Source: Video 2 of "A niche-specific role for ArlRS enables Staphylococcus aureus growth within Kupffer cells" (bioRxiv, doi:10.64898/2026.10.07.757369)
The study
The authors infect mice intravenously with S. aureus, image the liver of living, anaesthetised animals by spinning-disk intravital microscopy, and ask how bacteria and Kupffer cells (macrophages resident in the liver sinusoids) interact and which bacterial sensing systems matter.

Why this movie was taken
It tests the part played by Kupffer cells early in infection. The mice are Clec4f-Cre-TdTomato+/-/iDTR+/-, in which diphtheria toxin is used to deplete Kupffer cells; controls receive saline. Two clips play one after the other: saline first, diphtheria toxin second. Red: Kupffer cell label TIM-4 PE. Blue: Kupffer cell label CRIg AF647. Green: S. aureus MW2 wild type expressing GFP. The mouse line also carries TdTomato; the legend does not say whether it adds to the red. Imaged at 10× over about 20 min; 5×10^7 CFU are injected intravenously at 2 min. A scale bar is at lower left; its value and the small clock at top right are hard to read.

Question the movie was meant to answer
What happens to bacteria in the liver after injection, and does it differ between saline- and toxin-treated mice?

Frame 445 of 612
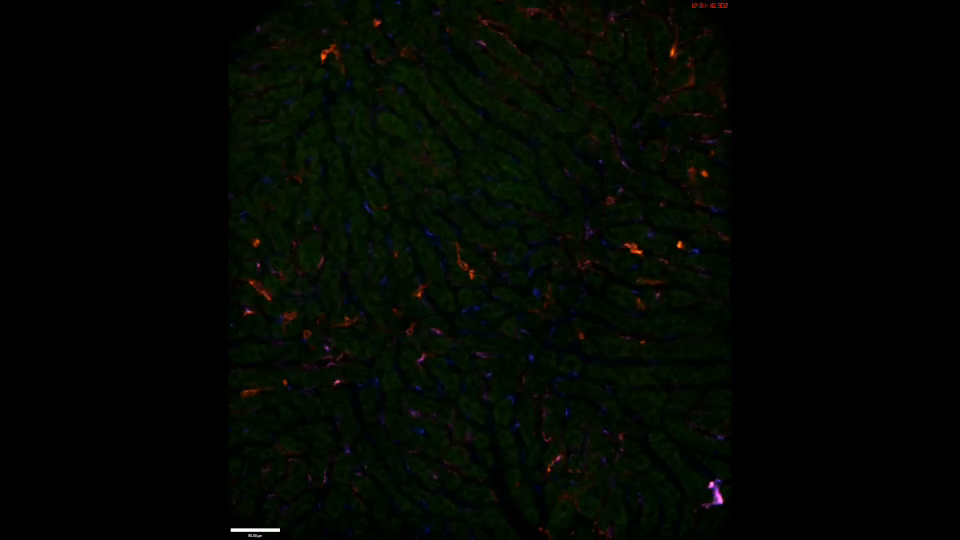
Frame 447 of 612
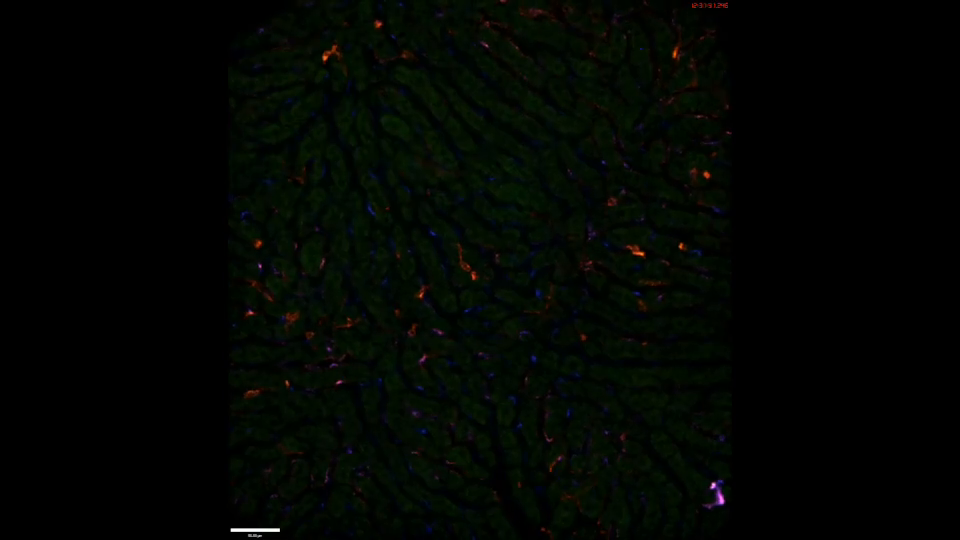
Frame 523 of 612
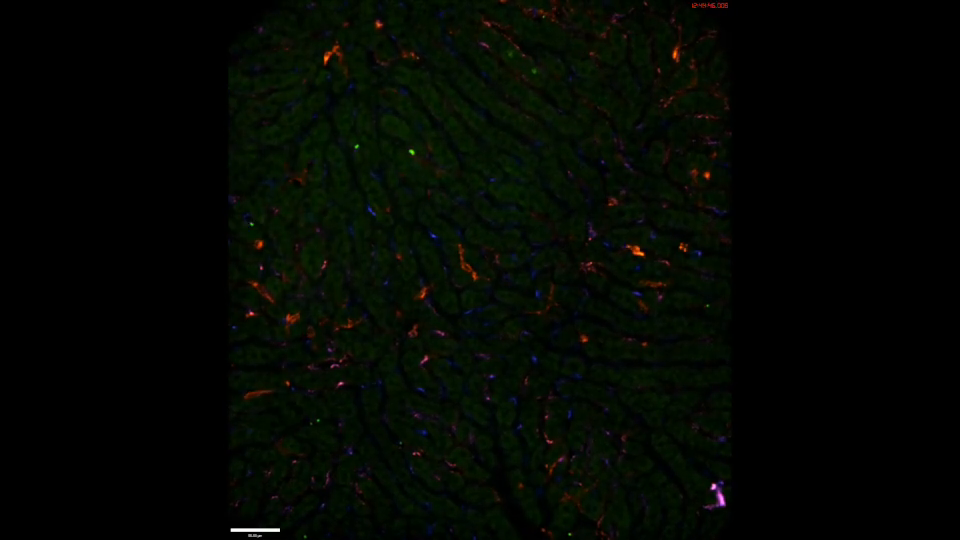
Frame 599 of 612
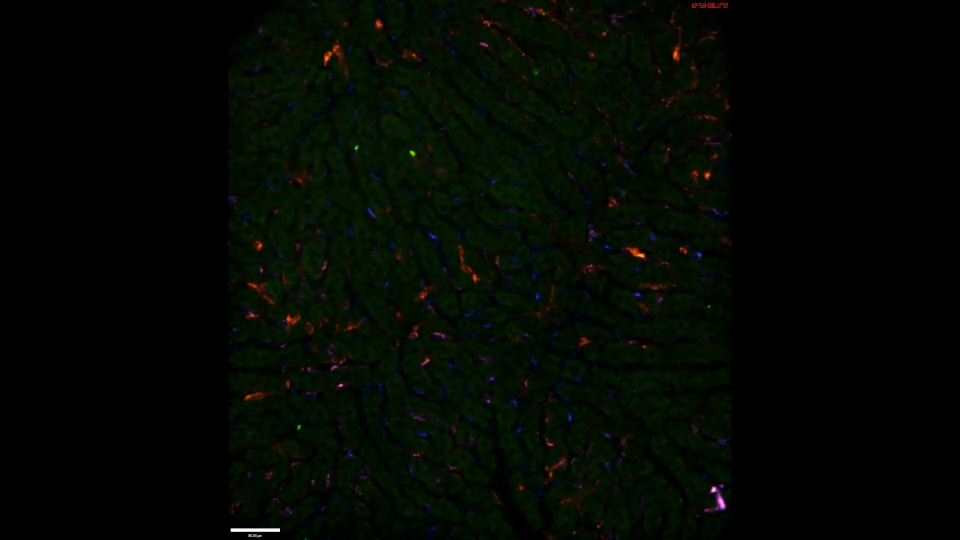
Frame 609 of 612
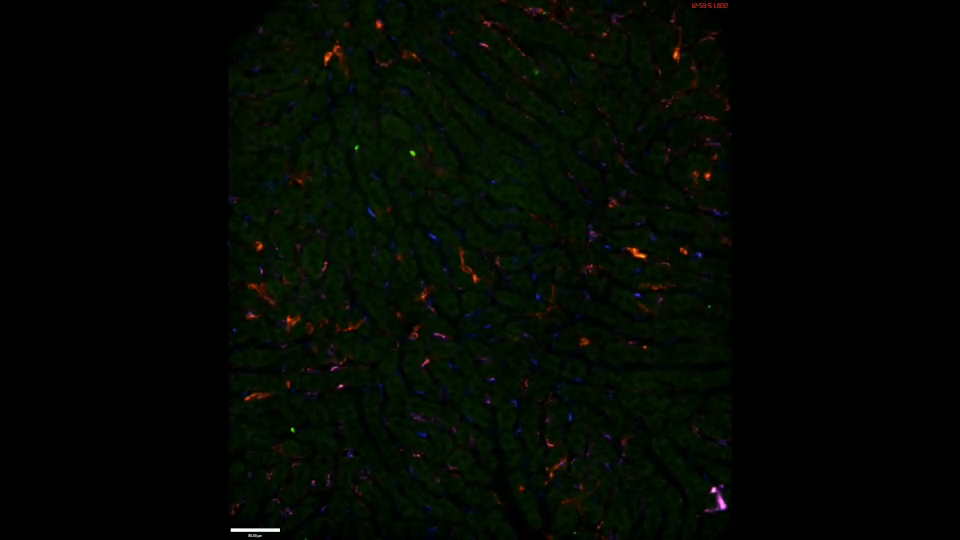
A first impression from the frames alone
Two parked S. aureus come together and travel on as one GFP-bright spot without Kupffer cells. Seen: after several minutes parked, the brighter of two neighbouring GFP spots approaches the fainter one. They meet, and the joined spot moves on in the same direction at an uneven pace, while nearby label fragments and other held bacteria stay put. Known: S. aureus has no flagella, and a free bacterium in sinusoidal flow would be gone within one imaging step. Inference: an unlabelled crawling leukocyte probably carries one bacterium and collects the other. The bright GFP suggests transport without prompt quenching, so a mobile phagocyte could partly replace the fixed filter and carry bacteria elsewhere. Slow slipping along endothelium into a neighbour is the main alternative.

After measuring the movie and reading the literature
Two held bacteria meet and creep on together
In one mouse liver stripped of its resident macrophages, one pair of Staphylococcus aureus spots that had sat still for minutes came together and crept about 30 micrometres along a blood channel as one spot, and the movie cannot show whether an unlabelled immune cell carried them or they slid along the vessel wall.

The tests that would name the cause (leukocyte label, endothelial label, flow tracer) cannot be run on this movie. What follows is one confirmed event, in one mouse, with an untested mechanism.

When Kupffer cells are removed, fewer circulating S. aureus are held in the liver. The paper counts those that remain (Fig. 1b) but, in the passages and figures I read, does not follow them. In the toxin-treated clip, 1 of 6 persistent green tracks moves.

What is seen: two GFP spots lie about 8 µm apart, still from frame 467 to about 537. From frame 539 the brighter creeps towards the fainter, which stays until they touch at about 549-567. They go on as an elongated pair, then as one bright spot. The leading spot covers about 28 pixels, roughly 30 µm, in about eight minutes; micrometres and minutes are calibrated against Video 4. Local tissue drifts only about 2.3 pixels, and the other five tracks net 2.8 pixels or less.

The first reader missed the arrival. Both spots entered from the right along the same channel, already slow, and stopped within about a minute of each other. The later journey continues that way. This counts against a steering cell, because wall-bound bacteria slipping with flow would do the same. A tissue shift and a brightening also precede departure, and some pauses may be video coding.

What is inferred: crawling-speed motion and a neighbour collected on contact slightly favour an unlabelled neutrophil or monocyte (about 40%). Repeated slipping on endothelium, vWF or platelet strands is practically equal (about 38%), and blood creeping in a stalled channel is possible (about 16%). No labelled cell surrounds the spot, though its core holds some red and blue that I cannot separate from bleed-through. Undimmed GFP fits every reading.

Repetition: the saline clip has 0 of 50 tracks over 12 pixels. Videos 3 and 4 have 21 such tracks, 13 of them in a badly drifting clip; none was checked by eye, and none of 260 in the scaled clips passes about 16 µm. Held bacteria can therefore shift somewhat with Kupffer cells present. No other movie shows a depleted liver.

The nearest paper opened, PMC4389265, shows neutrophils crawling in MRSA-infected sinusoids; carriage of S. aureus by neutrophils is a familiar idea (abstracts). What is left as new is this one joined journey in a depleted liver, carrier unseen. My seven searches of open papers are a limited test.

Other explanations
1. Stick-slip of bacteria bound to endothelium, vWF, platelets or fibrin, slipping downstream into a neighbour and detaching with it. About 0.38, practically equal to the leader. For: slow entry on the same line and later exit in the same direction; S. aureus binds vWF strongly under flow (abstracts). Against: bonds must re-form continuously for 8 min. 'Downstream' is inferred from arrival only.

2. Both held by a stalled plug of blood cells, or in slow flow, that creeps on after a tissue or pressure change. About 0.16. For: both stop within about 1 min of each other; a 1-2 px tissue shift at 523-533 precedes departure. Against: B1 moves while B2, 7.5 px ahead, stays.

3. Motion inside or along a fixed unlabelled cell, or with a moving labelled fragment. About 0.05.

4. Drift, focus or codec artefact as the whole cause. About 0.01; codec effects probably contribute to pauses and perhaps brightness.

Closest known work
Nearest opened: PMC4389265 (passages), mouse liver intravital imaging in MRSA bloodstream infection; few neutrophils at rest, significant recruitment from 1 h, crawling in sinusoids at 24 h. Same: organ, method, pathogen, crawling leukocytes. Differs: Kupffer cells present; the passages read do not describe carried bacteria. Left as new: one pair of held bacteria joining and creeping on in a depleted liver within 20 min, carrier unseen.
PMC13722319 (passages): review; depletion reduces hepatic trapping, neutrophils and platelets assist. No such event in passages read.
PMC8242348 and PMC6628357 (abstracts only): neutrophils as S. aureus 'Trojan horses'; not liver imaging.
PMC5742122 (abstract only): monocytes patrol slowly on endothelium; no bacteria.
PMC6495375 and PMC7494747 (abstracts only): flow-regulated S. aureus binding to vWF; supports the slip rival.

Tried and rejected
Drift or shared tissue motion: rejected by registration and fixed spots. Labelled carrier cell: no halo in the registered average; a label fragment in the spot core is not excluded. Flow direction from passing bacteria: too sparse. Reading the clock and bar label: too few pixels. Brightness rise as a third bacterium: not separable from focus, depth or codec change. An apparent 16 px mover in Video 4 lay on the scale bar (which also crashed before clips 2 and 3); cropped out and rerun in a check. Thresholds differ (toxin 25, others 30), so fainter movers in the other clips could be missed. Tracks needed at least 10 kept frames.

